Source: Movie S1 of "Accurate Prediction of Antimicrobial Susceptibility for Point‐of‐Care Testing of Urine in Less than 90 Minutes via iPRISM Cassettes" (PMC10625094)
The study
The authors place bacteria on microstructured silicon chips, illuminate the chips with white light and follow changes in the reflected light over time, with and without antibiotics. The chips carry periodic arrays of square microwells (about 2.7 µm wide, 4 µm deep, walls about 0.7 µm) and are amine-functionalized, giving a slightly positive surface charge.

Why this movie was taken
To view directly the bacteria on the chip that the optical signal is meant to report. It shows E. coli on the silicon surface during the first 25 min after introduction to the chip. The strain is not stated for this movie, and no antibiotic is mentioned. The images are greyscale, with no fluorescent marker described. It is one field with two areas: a smooth grey area on the left and a dark area with a regular dotted lattice on the right, presumably the microwell array, though neither is labelled. There are 65 frames; no clock or scale bar is visible, and the frame interval is not given.

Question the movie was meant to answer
What do the bacteria look like and do at the chip surface after they are introduced?

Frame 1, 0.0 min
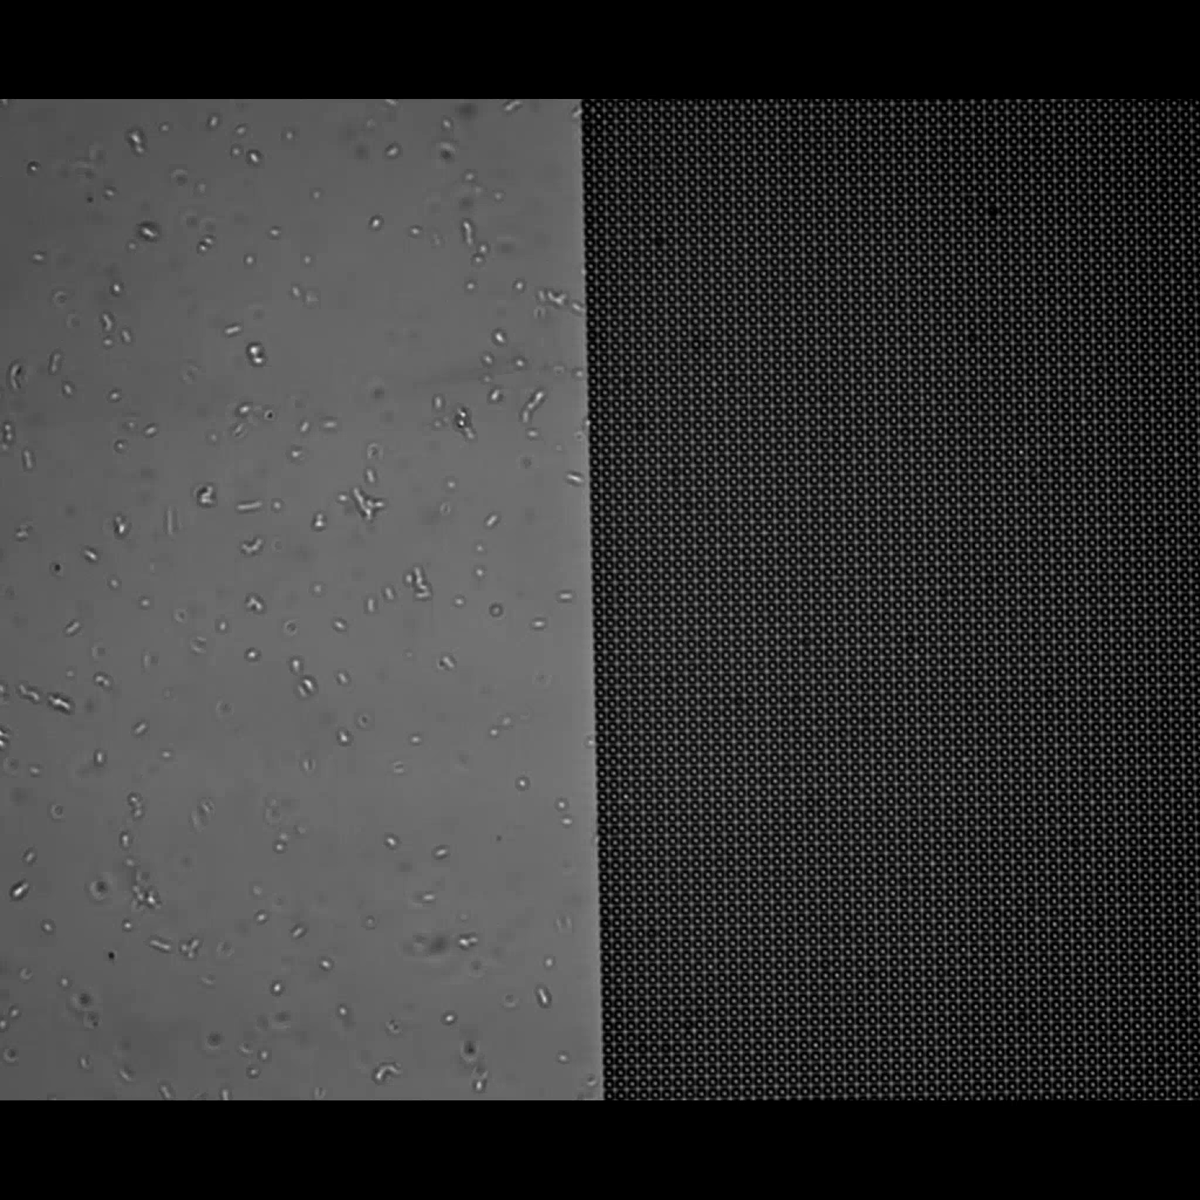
The system is a population of E. coli meeting an amine-coated silicon chip. E. coli is a rod a few micrometres long, with a negatively charged, lipopolysaccharide-rich outer membrane. Motile strains swim with rotating flagella and tend to linger near surfaces. A slightly positive surface should favour capture, first as weak, reversible contact and then as firmer attachment through the envelope, flagella or fimbriae. Wells about 2.7 µm wide could each admit a cell or a few, and the optical assay depends on what the cells do there. With no antibiotic mentioned, the movie probes early arrival, movement and attachment.

Cells have already reached the smooth surface: well over a hundred lie scattered there, mostly as single short rods, with some end-to-end pairs, probably dividing or newly divided, and a few small clumps. Compact dots may be short cells or rods standing on one pole. Faint rings and blurred spots suggest that other cells are still suspended above the focal plane, so the population is probably divided between surface and liquid. One frame cannot separate attached cells from swimming or drifting ones. In the presumed microwell array the lattice's own contrast hides any bacteria, so their absence there cannot be inferred.

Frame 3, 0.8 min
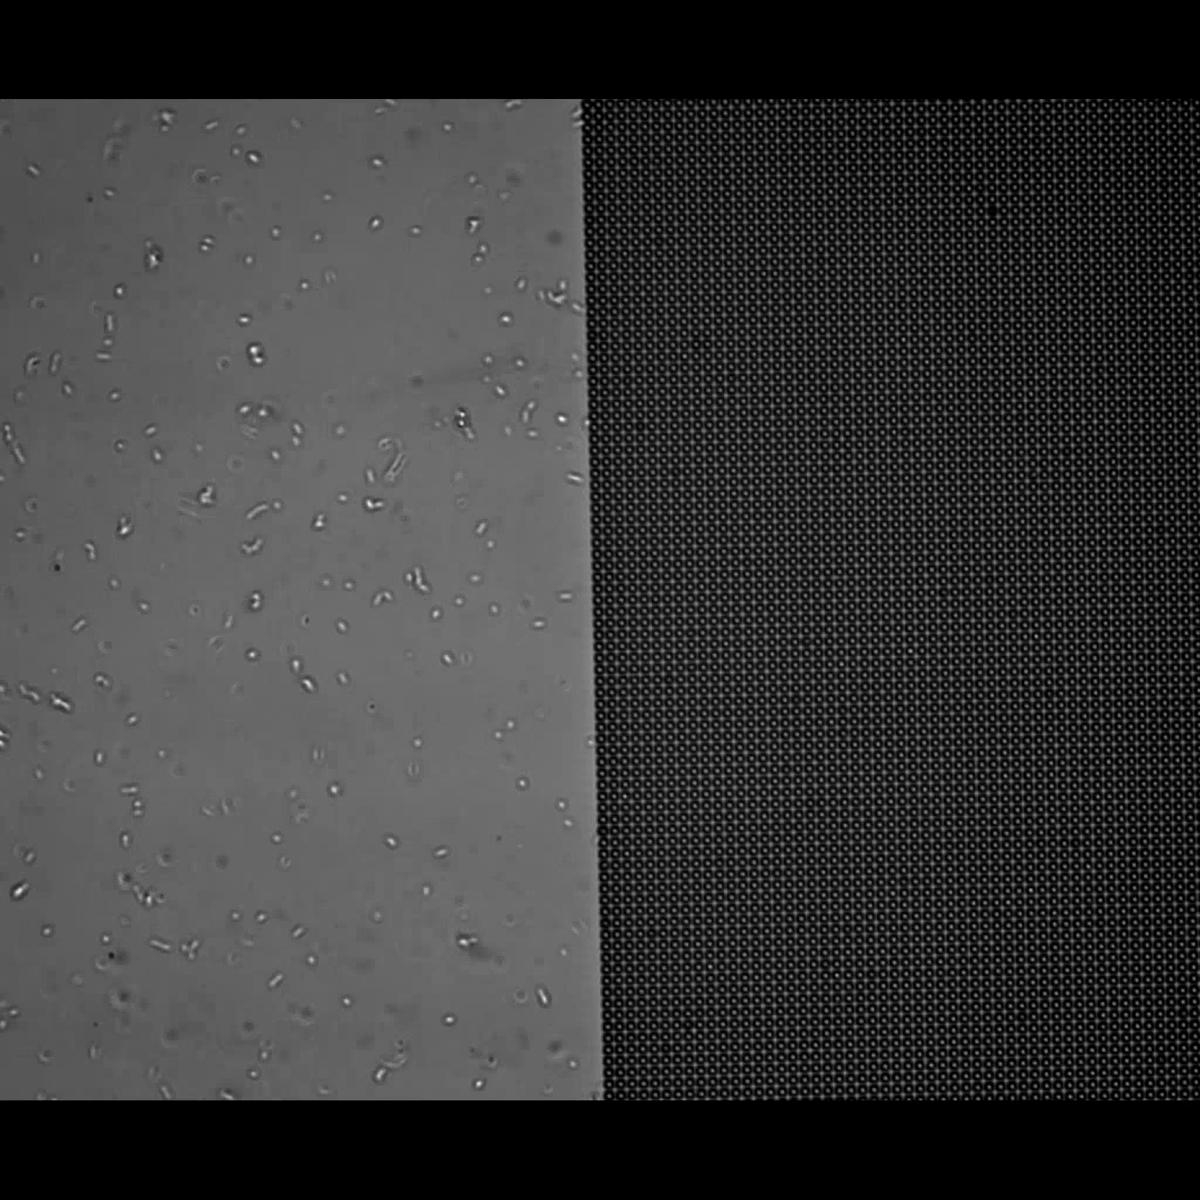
The population now separates into held and mobile cells, which the first frame could not show. Many rods and clumps, including a Y-shaped trio and several end-to-end pairs, keep both position and orientation across 0.8 min. Free micrometre-sized cells would diffuse or swim away in that time, so these are probably attached, plausibly helped by attraction between their negative envelopes and the amine coating.

Other cells are only loosely held or still free. One rod near the array lies in two different directions and then appears as a compact spot in nearly the same place, as if pivoting or tipping up on one anchored pole. A branched clump in the middle of the smooth area shrinks as members leave or reorient. The defocused cells share a direction: they shift toward the array by about 2.5 µm per sample, roughly 0.1 µm/s, while attached cells stay put. A weak current probably carries the suspended cells past the chip; swimming would be faster and less uniform. The interval is too short for division to explain the changes.

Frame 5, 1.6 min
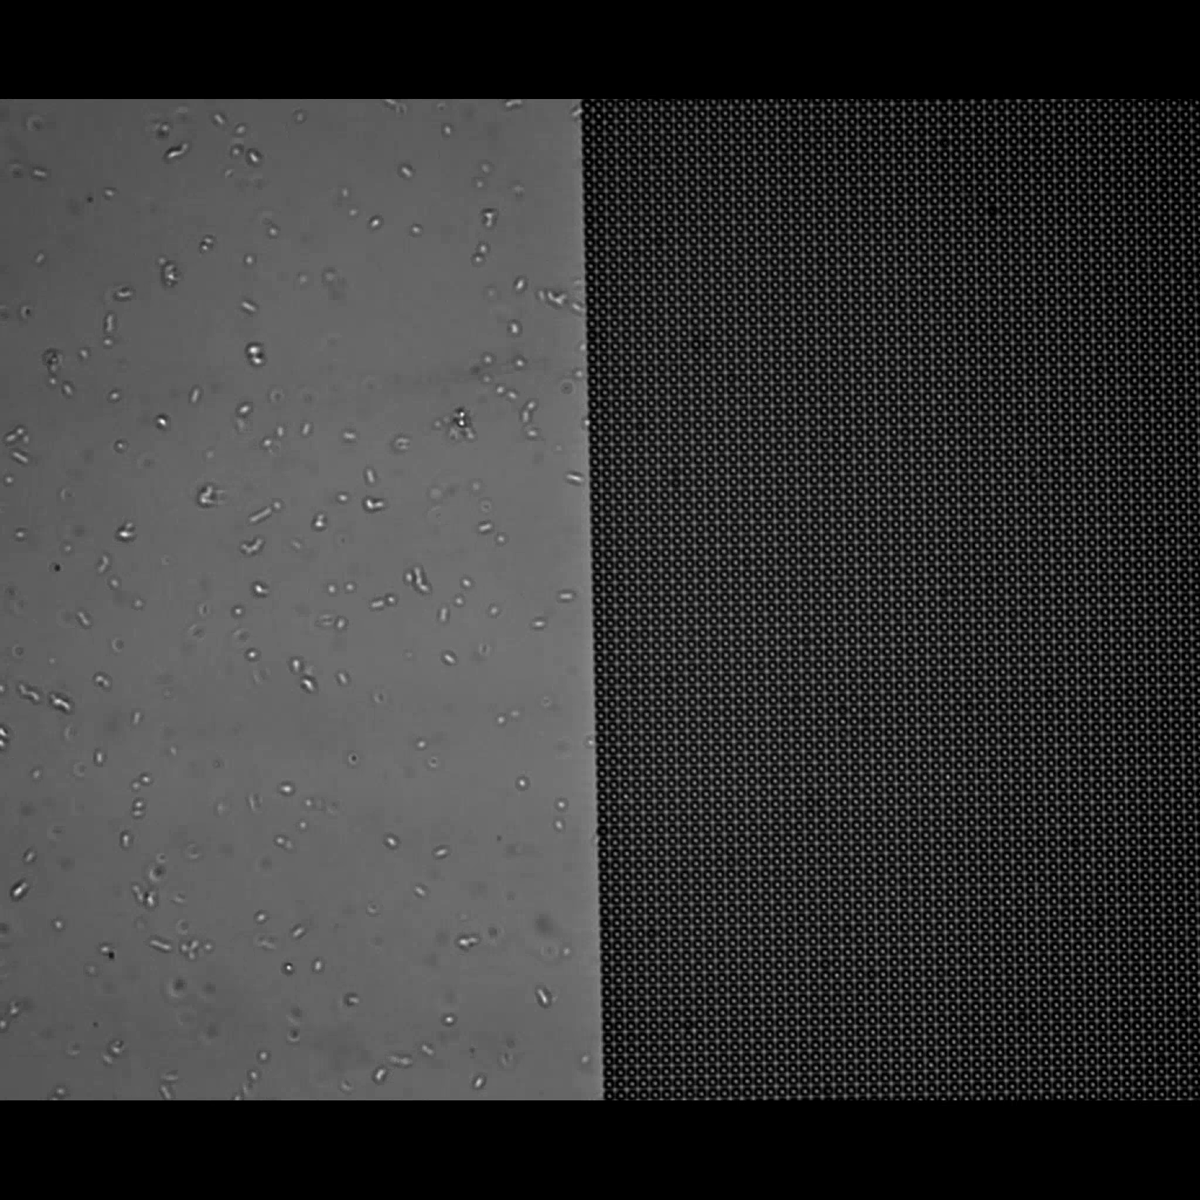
The attached population is still being sorted, with firm hold, one-point tethering and free movement occurring side by side. Many rods keep position and angle, as do the Y-shaped trio and several end-to-end pairs, which supports stable attachment. Other cells stay in place but turn: one compact cell in the lower part of the smooth area shows its rod profile and then tilts, and another rod near the left edge swings through a large angle. One anchored pole would explain this, with Brownian torque or flagella rotating the body.

Loose clumps shift by only a few cell lengths, while the branched clump in the middle is now little more than two cells lying in an L, suggesting weak cohesion. Out-of-focus cells keep drifting slowly toward the array, as expected for passive cells in a weak current rather than sustained swimming, which would probably carry a cell across the field between samples. Swimmers may still be among the cells that appear and vanish. Exchange continues without an obvious net gain.

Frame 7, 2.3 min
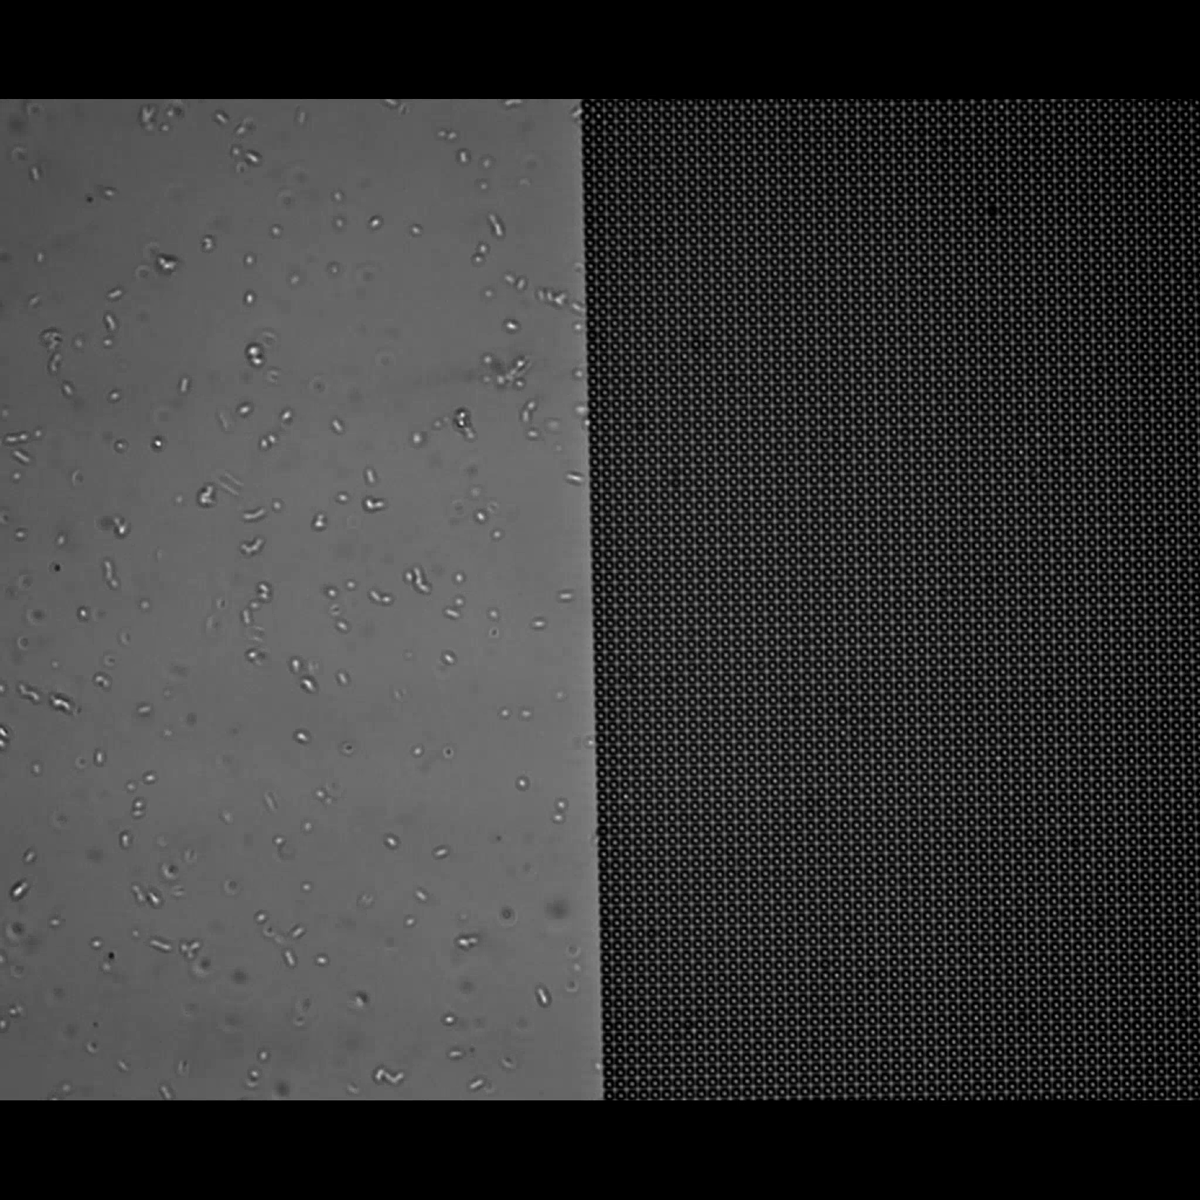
Cells are still landing and turning among a stable attached majority, and some new contacts now last from one sample to the next. In the central smooth area, a rod appears beneath an existing small clump at about 2.0 min and is still there at 2.3 min. Near the lower edge, neighbouring cells come together as a bent group over the same period. Meeting through diffusion, drift in the current or pivoting is likelier than division over so short a time.

The Y-shaped trio and several end-to-end pairs stay fixed, but a rod in the lower area turns through a large angle while barely moving, again suggesting one anchored pole. Elsewhere a long rod swings away from a stationary cell at its end, so touching cells need not be joined. Other cells vanish or blur, probably by lifting into the liquid. There is no clear net gain. In the array, single lattice sites darken or brighten between samples, as cells crossing or entering wells might make them do, but no cell body can be recognised there.

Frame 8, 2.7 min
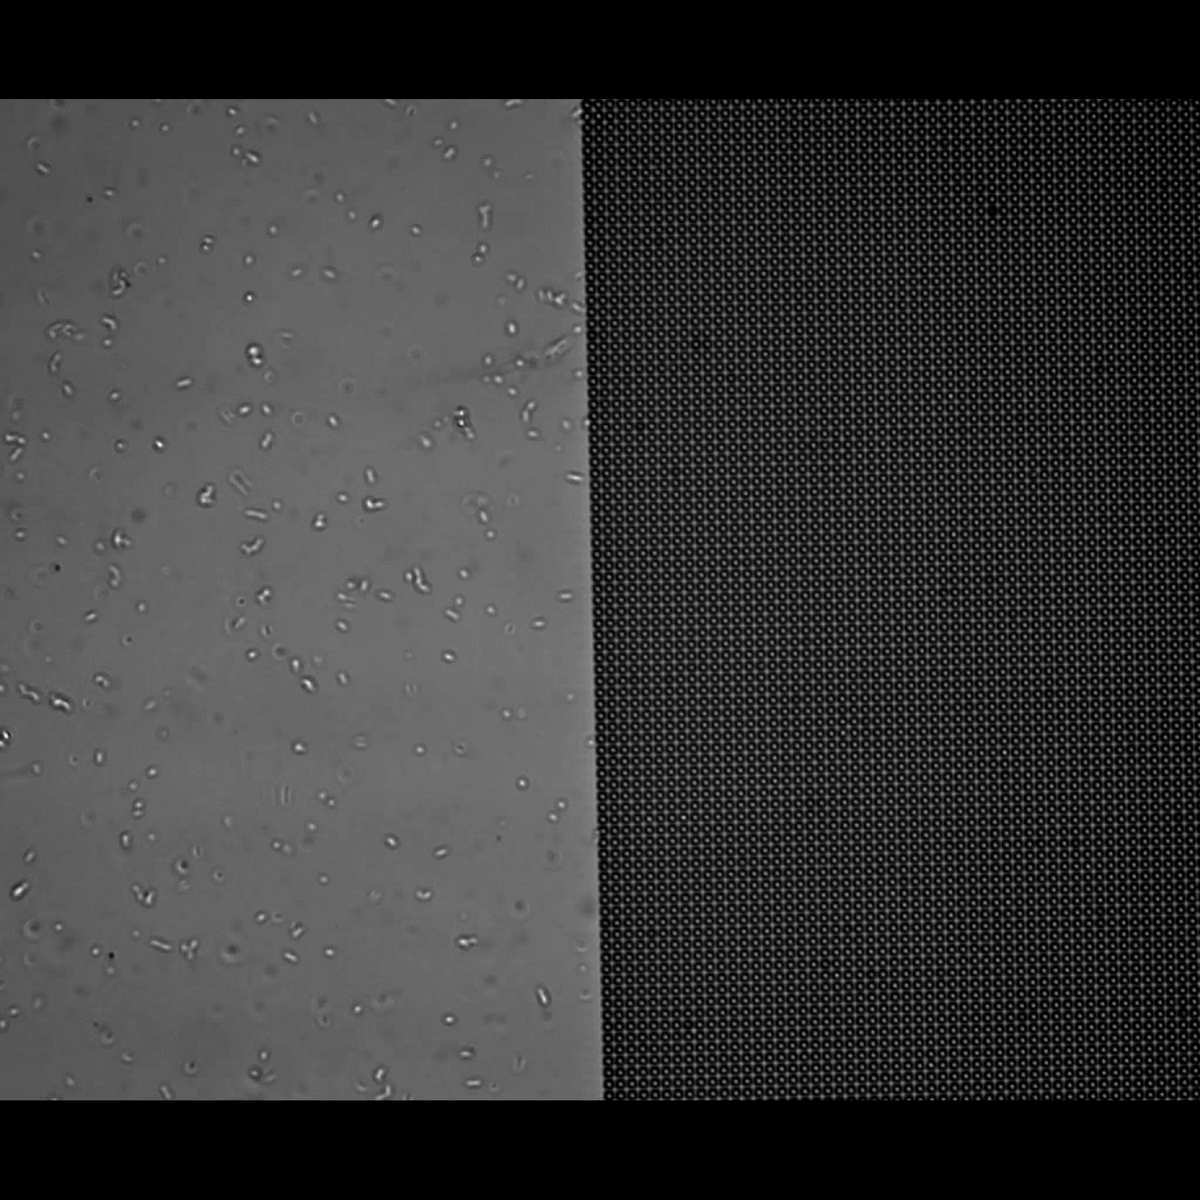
The loosely joined groups rearrange most over this interval, while the firmly held cells stay put, so contact between cells looks weaker than contact with the chip. The Y-shaped trio, its long end-to-end neighbour and many single rods keep position and angle. The bent group near the lower edge, which had recently come together, has come apart, leaving one rod in place, and a clump in the upper part of the smooth area has moved off by several cell lengths. In the middle, a closely spaced pair has separated, leaving one rod in place.

Attachment remains incomplete for some single cells: a rod in the lower group swings to a shallower angle about a nearly fixed point, consistent with a polar tether. A longer, defocused rod turns and shifts only slightly, probably hovering just above the surface or loosely tethered. Of two neighbours nearer the array, one blurs in place, probably lifting or tilting. Net occupancy shows no clear change.

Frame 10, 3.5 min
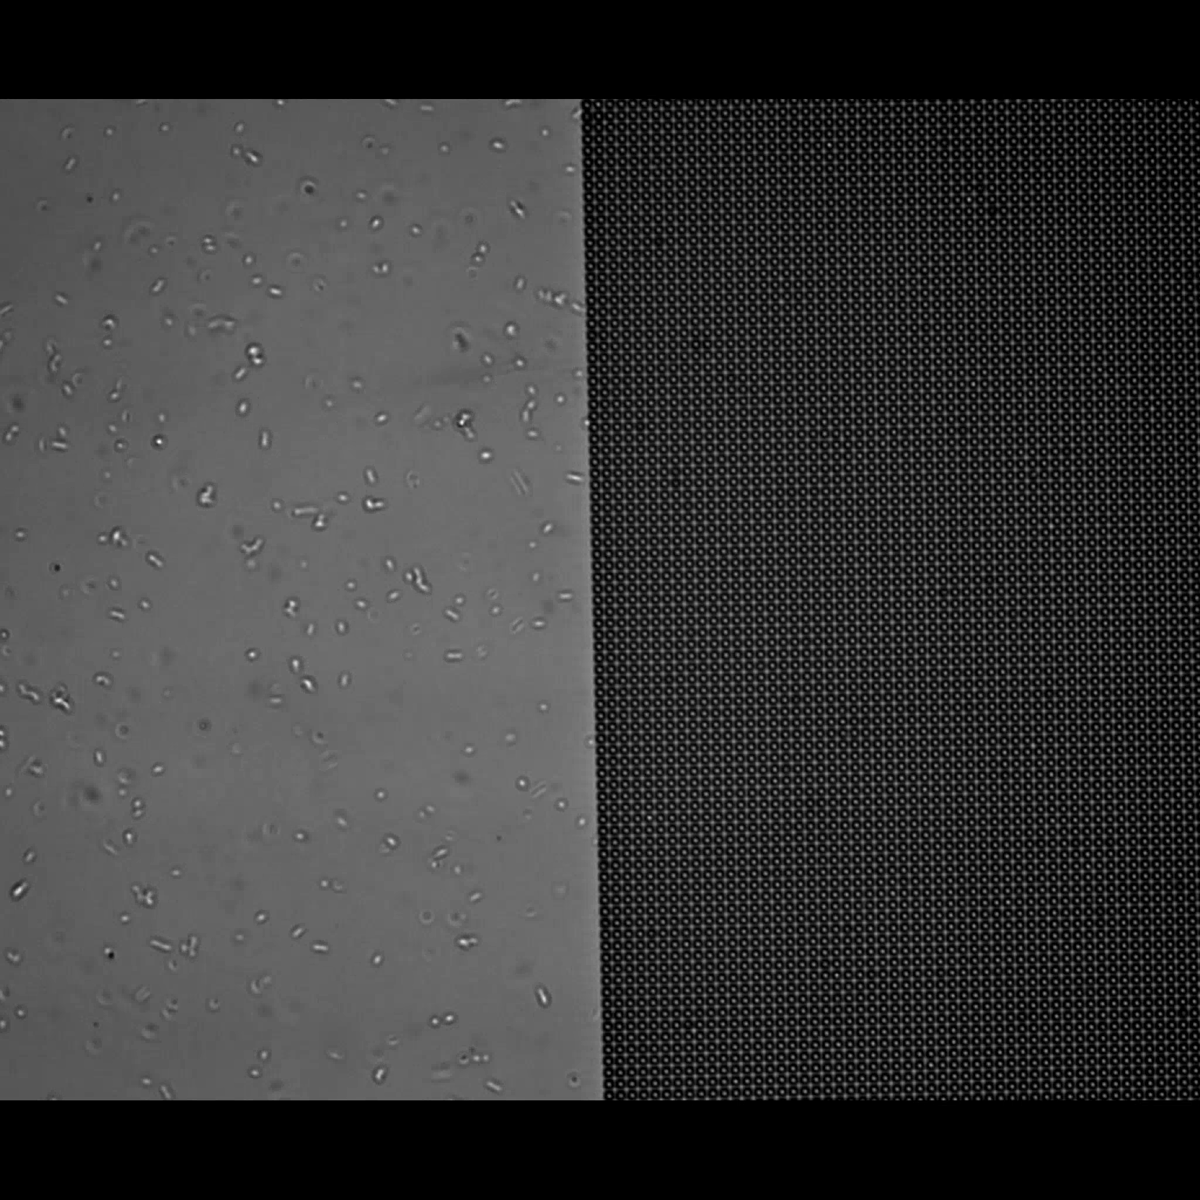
The weakly held cells turn over nearly all at once between 3.1 and 3.5 min. About half of the sharp cells are no longer within 1.5 µm of their last position, against about a third in an ordinary sample, and suspended cells lose their steady drift toward the array in the same step. That is as much change as several ordinary samples bring, so either the liquid was disturbed or more time passed between these exposures. The long, defocused rods in the middle vanish in this step, as hovering or weakly tethered cells would.

The step acts as a test of adhesion. The long cell beside the Y-shaped trio, a stacked pair in the middle and many single rods stay fixed, so a well-attached fraction persists. The trio, which I had counted among them, stays at its site but now shows an upright rod beside compact cells, so at least one member was probably held only by a pole or by its neighbours. In the upper left, a wandering clump reaches a fixed rod at 3.1 min, and a bright bent group remains there at 3.5 min.

